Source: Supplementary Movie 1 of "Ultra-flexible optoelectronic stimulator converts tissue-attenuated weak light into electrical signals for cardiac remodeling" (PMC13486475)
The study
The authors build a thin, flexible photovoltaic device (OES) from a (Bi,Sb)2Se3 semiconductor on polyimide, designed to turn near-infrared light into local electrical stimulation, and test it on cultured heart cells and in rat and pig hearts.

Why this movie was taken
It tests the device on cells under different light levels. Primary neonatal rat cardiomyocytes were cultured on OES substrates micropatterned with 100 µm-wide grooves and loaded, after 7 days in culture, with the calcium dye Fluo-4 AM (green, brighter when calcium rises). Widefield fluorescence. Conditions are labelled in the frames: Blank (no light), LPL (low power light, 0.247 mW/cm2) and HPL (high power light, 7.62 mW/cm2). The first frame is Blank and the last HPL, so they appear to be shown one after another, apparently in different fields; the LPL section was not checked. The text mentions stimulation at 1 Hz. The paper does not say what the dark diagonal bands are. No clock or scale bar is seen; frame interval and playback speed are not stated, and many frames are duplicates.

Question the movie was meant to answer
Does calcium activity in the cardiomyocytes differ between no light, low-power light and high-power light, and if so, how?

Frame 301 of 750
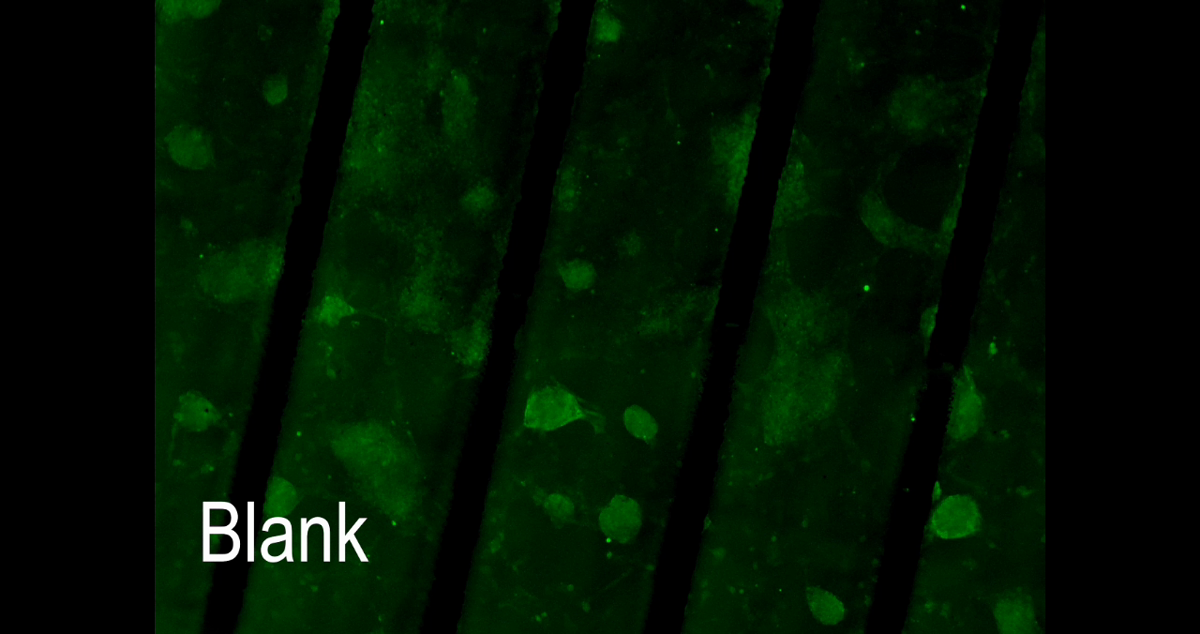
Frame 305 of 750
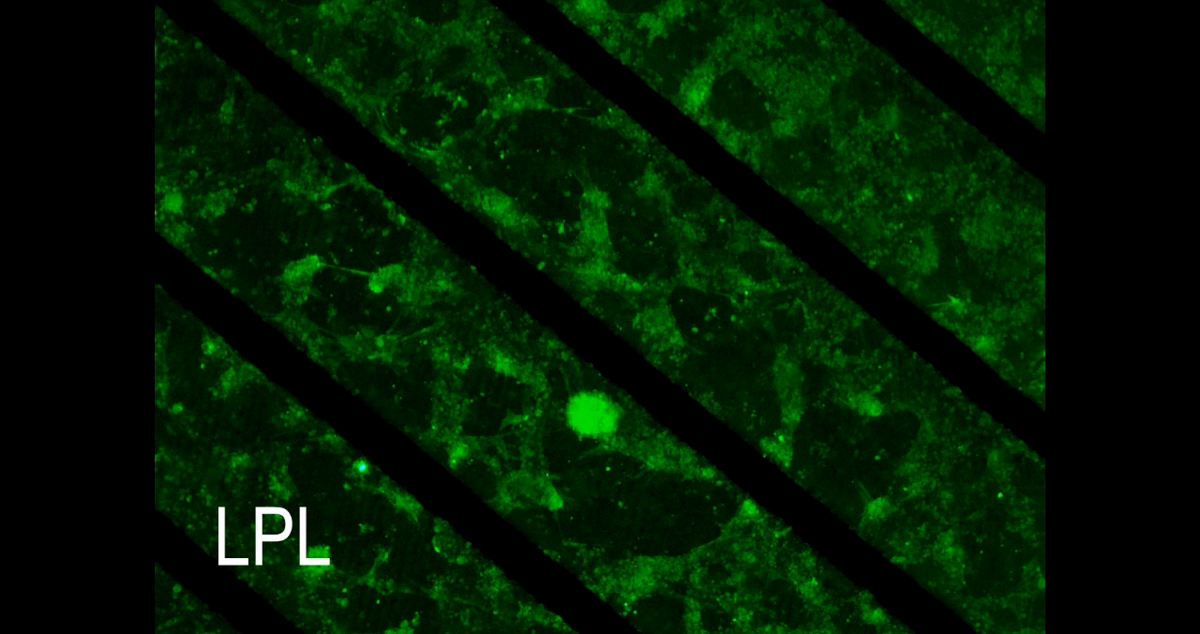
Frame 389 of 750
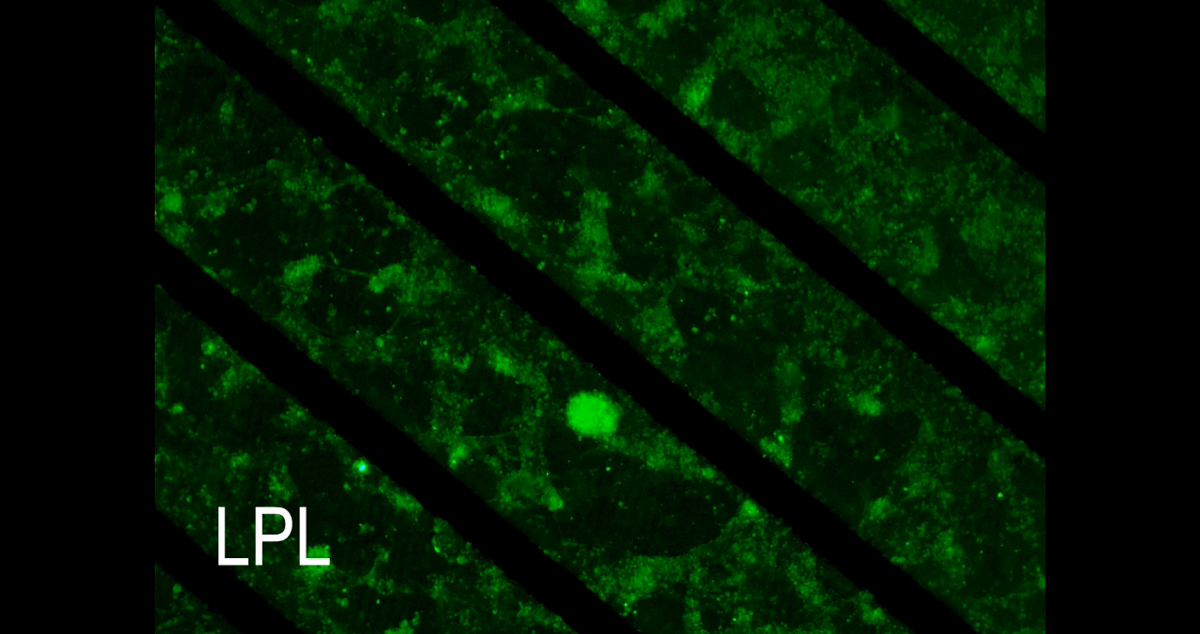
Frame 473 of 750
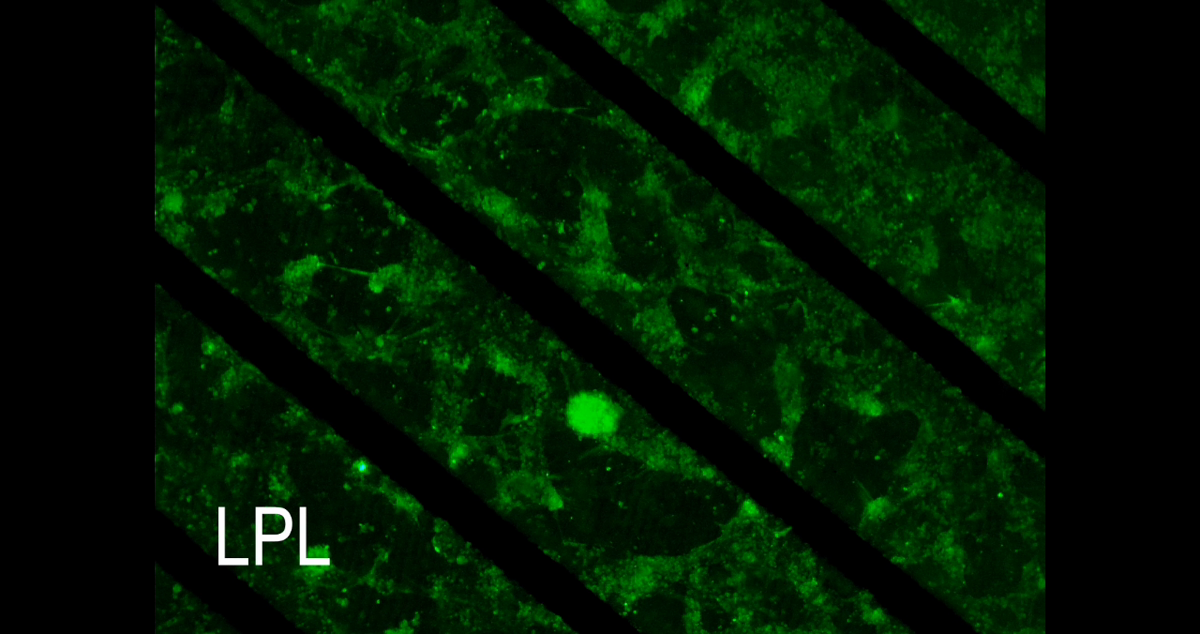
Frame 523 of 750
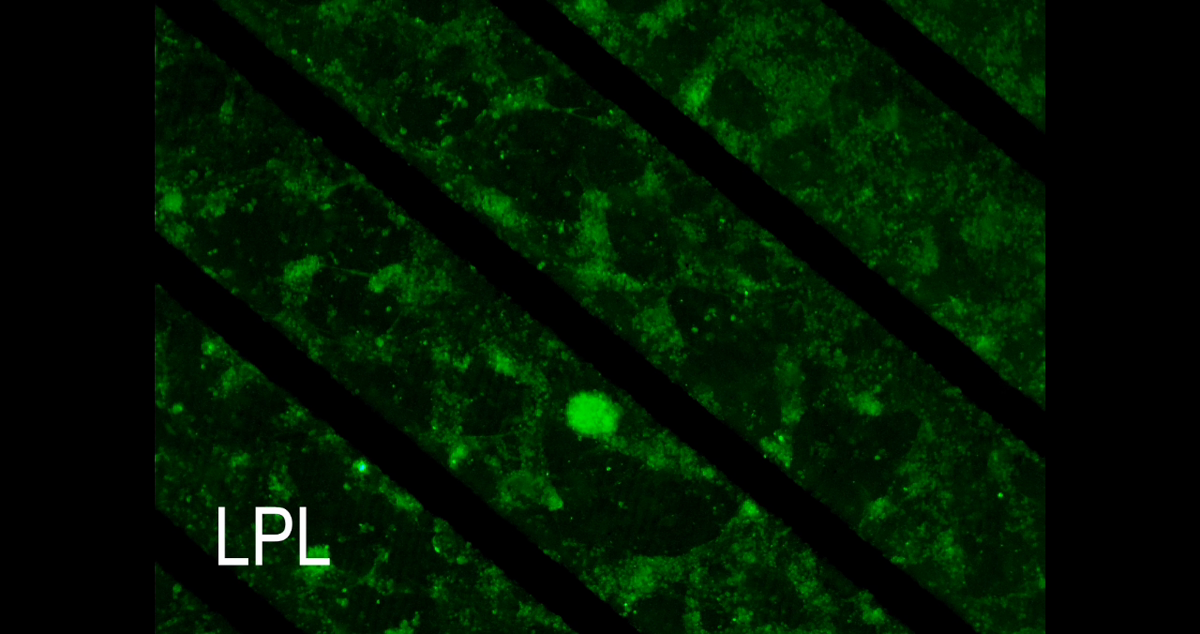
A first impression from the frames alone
Low-light beats stay on a fixed 15-frame grid, and the apparent pause does not shift the phase. The LPL peaks in the notes (305, 317, 335, 353, 365, 380, 395, 407, 425, 437, 449, 473, 485, 497, 515) span 210 file frames in 14 intervals, exactly 15.0 each. Each lies within 6 frames, one displayed image, of a strict 15-frame grid starting at 305. The earlier note reads the 449 to 473 gap as a pause or skipped response. On the grid no beat is missing: 449 is about one image early, 473 half an image late, and 485 is back on the grid. A free-running pacemaker normally accumulates timing jitter, while a network following an external clock does not. This is the movie's best hint of external pacing, and it does not depend on comparing fields. Image spacing is coarse, and a very regular biological pacemaker could look the same over 15 beats.

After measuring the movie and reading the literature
Low-light heartbeats average 1 Hz, not clock-strict
Under low light the heart cells in one field beat about once per second on average, but the apparently strict timing comes from a movie with coarse time steps, and the paper's own finer trace of the same beats shows gaps of roughly 0.8 to 1.4 seconds.

What cannot be tested comes first: I found no light-pulse log and no dark recording of the low-light field, so whether light triggers these beats stays open. The reader's argument was that 15 beats on a 15-frame grid, unshifted by a pause, point to an external clock.

The beats are real, in one field. They appear together in most of it (190 of 291 tiles active, median correlation 0.84) with a mean period of 2.5 displayed images, or 15 file frames. The movie runs at double speed, and 14 of 14 beats match Fig. 4g at 0.40 s per image, so the mean period is about 1.0 s. Fig. 4g seems sampled twice as finely.

The strictness does not survive. The reader's tolerance covers about 87% of the beat cycle, and a simulated free-running network with 5% jitter looks this aligned in 92% of runs. In Fig. 4g, read by eye, 14 intervals run from 0.78 to 1.37 s. The reader's pause is the 1.37 s interval, visible in three of three regions. No beat is lost by count, so the reader is right there. Successive intervals are uncorrelated (+0.03), which occurs in 1.3% of matched clocked simulations and 15% of free-running ones. That is modest evidence from one trace.

Other fields weaken the inference, though they are different cultures. One unstimulated field keeps steadier time (3.2% of its period, five beats) than low light (about 14%). None of three known drives in Movie 3 gave beats at the drive rate (Fig. S14). In the one high-light field two regions make 16 and 15 beats, and movie clusters drift in opposite directions by up to 0.17 cycle.

Several measurements go the other way. The low-light mean is 1.004 s, and all three points in Fig. 4i are exactly 15. Phase against a 1 s clock moves only 0.16 cycle and returns, which both models can produce. The high-light field average holds its phase to 0.03 cycle, and one high-light trace fits neither model. Loose entrainment therefore remains a serious rival, at about 40%.

The paper already plots these beats and their count, and I found no test of phase in it. Jitter and pauses are ordinary in spontaneous cultures. Proper optical-pacing work scores a response to each known pulse. The strict grid is mainly a sampling effect, so I score it low.

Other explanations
1) External 1 Hz pacing with loose or partial entrainment (about 40%). FOR: mean 1.004 s, counts 15/15/15, 1 Hz named in the text, bounded LPL phase (0.16 cycle), flat mean HPL phase. AGAINST: intervals of 0.78 and 1.37 s, no negative lag-1 correlation at the finer sampling, 16 against 15 beats in two HPL ROIs, 0 of 3 drives followed in Movie 3. 2) Strict 1:1 capture of each pulse (about 3%). AGAINST: grid residual SD 0.136 s and a 1.37 s interval; no pulse log to test directly. 3) A truly skipped response near frames 455-467 (about 2%). AGAINST: the interval is 1.37 s, not 2 s, and 15 beats occur in 15 s. 4) Display artefact with no regular beating: rejected, because Fig. 4g shows the same beats.

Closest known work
Nearest: PMC13486475 (source, opened): plots the same beats and count; no phase test. PMC9541716 (opened, passages): spontaneous neonatal/fetal murine ventricular cultures with irregular intervals and pauses; same kind of jitter, no light device. PMC8178324 (opened, passages): intervals and CV of spontaneous clusters, mouse clusters about 1.25 s; a near-1 s rhythm needs no pacing; other species and format. PMC5570338 (opened, passages): infrared optical pacing with capture scored as a response to every known pulse; that is the test missing here. PMC10797444 (opened, passages): light on a polymer speeds spontaneous beating of human stem-cell cardiomyocytes; rate change without beat-by-beat capture. Left as new: only that the beats of this one LPL recording are looser than the movie suggests, a note on the data and not a biological finding.

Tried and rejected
Strict grid: rejected by Fig. 4g timing and by simulation at the display step. Missing beat at 455-461: rejected, kept as one long interval. Windowed phase against a 1.0 s clock as a decider (first run failed on a software error; rerun): LPL result falls inside both models, so not decisive. HPL tile clusters: period 0.96-1.03 s and opposite drifts, but clusters were chosen from the same data, overlap in space, and one (101 tiles) has weak coherence. Movie 3 interval scatter: coarse sampling, only mean periods used. Movie 2 48 V/cm: bursting, not usable. Searches on optical pacing and phase locking found no phase test of this device.

